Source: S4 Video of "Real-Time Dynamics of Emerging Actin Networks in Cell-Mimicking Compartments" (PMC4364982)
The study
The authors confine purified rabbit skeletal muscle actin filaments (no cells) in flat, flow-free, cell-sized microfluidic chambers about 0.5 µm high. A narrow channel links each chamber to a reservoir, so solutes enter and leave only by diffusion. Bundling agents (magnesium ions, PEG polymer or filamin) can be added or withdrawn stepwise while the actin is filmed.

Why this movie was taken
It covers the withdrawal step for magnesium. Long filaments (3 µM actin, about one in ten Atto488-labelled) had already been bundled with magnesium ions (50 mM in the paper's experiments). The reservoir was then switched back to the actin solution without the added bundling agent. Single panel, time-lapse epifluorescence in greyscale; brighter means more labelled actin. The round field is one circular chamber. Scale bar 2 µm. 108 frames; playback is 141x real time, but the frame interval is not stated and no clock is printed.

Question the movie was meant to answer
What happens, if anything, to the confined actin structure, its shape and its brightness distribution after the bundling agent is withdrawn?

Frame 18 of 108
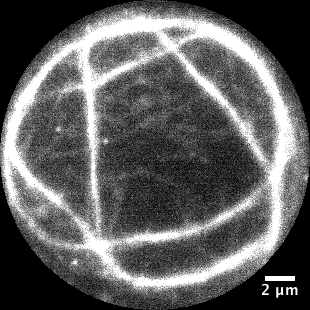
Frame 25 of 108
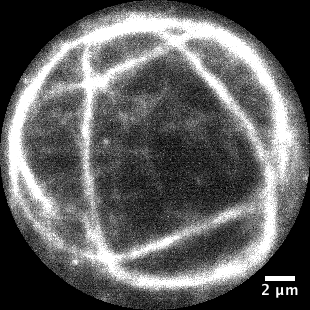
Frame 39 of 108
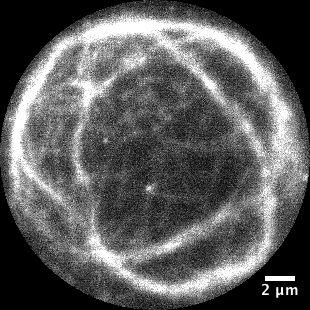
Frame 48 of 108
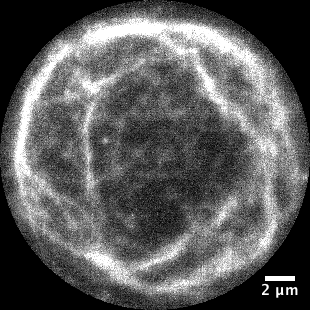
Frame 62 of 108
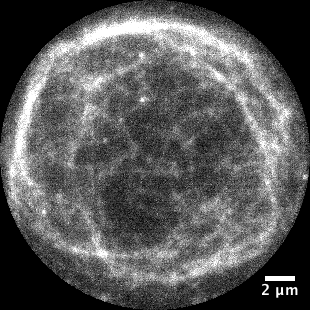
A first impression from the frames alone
Crossing bundles appear to swap partners: an X crossing turns into one smooth inner arc. Seen: at frame 1 the left chord and short upper chord cross as two straight bundles. Their arms toward the wall fade, and by frames 49-52 the lower arm of the left chord curves continuously into the inner arm of the upper chord, so the two surviving arms come from different original chords. The notes describe the left chord curving into the lower cable and the right chord into the lower-right cable, so the same outcome may occur at three junctions. Inference: filaments may be shared between bundles through the crossing, or loosened filaments may zip onto the neighbouring arm that needs the gentler bend. Unbundling would then rewire the network as well as dissolve it. The simpler alternative is that the outer arms vanish and the inner arms only overlap at a crossing that is still sticky.

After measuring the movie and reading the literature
A dissolving actin crossing becomes a bent arc
As magnesium washes out, one of three bundle junctions examined in one movie changes from an X to a bent strand as its wall-facing arms fade; whether any filament changed partners, or had always turned that corner, cannot be told from these images.

The deciding test cannot be run: these are single-colour images, and no single filament can be followed through a crossing. What follows describes shape at one junction.

Long actin filaments bundled by magnesium form one connected polygon-like network, which slackens and dissolves when magnesium is withdrawn. The finding asks whether crossing bundles change partners on the way.

One of three junctions examined shows the described change. At upper left, frame 1 has two bright bundles crossing, plus a faint fifth arm. The left arm weakens from frames 22-28, the up arm from about frame 43, a Y with a stub follows, and by frames 52-56 the lower and right arms read as one bent strand. By frames 55-57 these stand 91 and 101 grey levels above background, while the up arm, at 19, is below the random-mesh limit of 57. The left side, at 68, is not, so its loss is not proven. One measure has the corner opening from 117-120 to 127-153 degrees, but another gives 104-113 degrees in frames 41-50. At lower left the chord frays; at right, chord and cable had already met.

Partner exchange is not shown. Two arms outlasting two others would look the same, and the inner arms only dim, although dissolution could mask a gain. The likeliest account, at about even odds, is that some filaments always turned this corner and become visible as the rest leave. The paper argues that filaments are shared between links and acutely bent at nodes, and the assembly movie shows a strand bending through a node there. Yet that strand joins other arms, and the network was rearranged before disassembly was filmed. Early arm intensities are mixed: right exceeds left in five of five windows, but down exceeds up in only three of five, with saturation. Arms that merely overlap remain possible.

None of four other movies repeats it. In PEG removal a junction ends as an arc, but it began as a bent Y and its arms fade nearly in step. The filamin X persists where nothing dissolves, short-filament clusters have no crossing, and the fourth is assembly.

Figure 2a vii shows the bent stage without comment; Figure 6 shows buckling only. Some other figures were not viewed. The source is the only paper I opened; axon zippering is a lead by search text only. What remains is one uncertain example of a mechanism the authors already propose.

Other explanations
1) Separate arms overlapping at a still-sticky node, no filaments running down-to-right (about 27%). For: straight X at frame 1; bright node blob and stub in frames 37-51; the up/down balance of frames 1-10. Against: bent strand by eye in frames 52-56. Not excluded.
2) True partner swap, filaments zipping from outer onto inner arms (about 13%). For: Y shape with inner web, displaced fork in frames 37-51. Against: no intensity gain in down or right arms, 152/146 to 91/101, though net dissolution could hide a gain; attraction is weakening. Not excluded.
3) Chance alignment in a fluctuating mesh or display effects (about 10%). For: one node only, inconsistent angles, left-side signal above the null late. Against: inner arms above the null through frame 57; no repeated frames.

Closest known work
PMC4364982 (opened; the only paper opened, and the source): shares the data, filament sharing, bent nodes and tension release. Left as new: only the description of one node losing its wall-facing arms and ending as a bent strand; its figure already shows that stage.
Not opened, from search text only: PMC5478281, axon shafts zippering and unzippering, similar Y-junction physics, different material; PMC6341221, CaMKII-actin bundles and crossover junctions; PMC6432226, review of bundles. Seven title/abstract searches found no report of crossing bundles exchanging arms during unbundling; this limited search cannot show absence.

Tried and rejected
Path tracing of arms wandered in diffuse background; not relied on, though its angles went against relaxation. Frame differences in a check invalid, redone in a check. Arc script in a check crashed, redone in a check. S1 arm intensities as proof of frame-1 connections: rejected, network rearranged in between. S5 as a repeat: rejected, already a bent Y, and its outer, inner and lower arms fall almost alike to 0.57, 0.60 and 0.67 by frame 56, so no selective outer-arm loss. Three matching junctions: rejected, 1 of 3. Arm-imbalance as firm evidence for down-to-right sharing: rejected, down exceeds up in only 3 of 5 early windows.

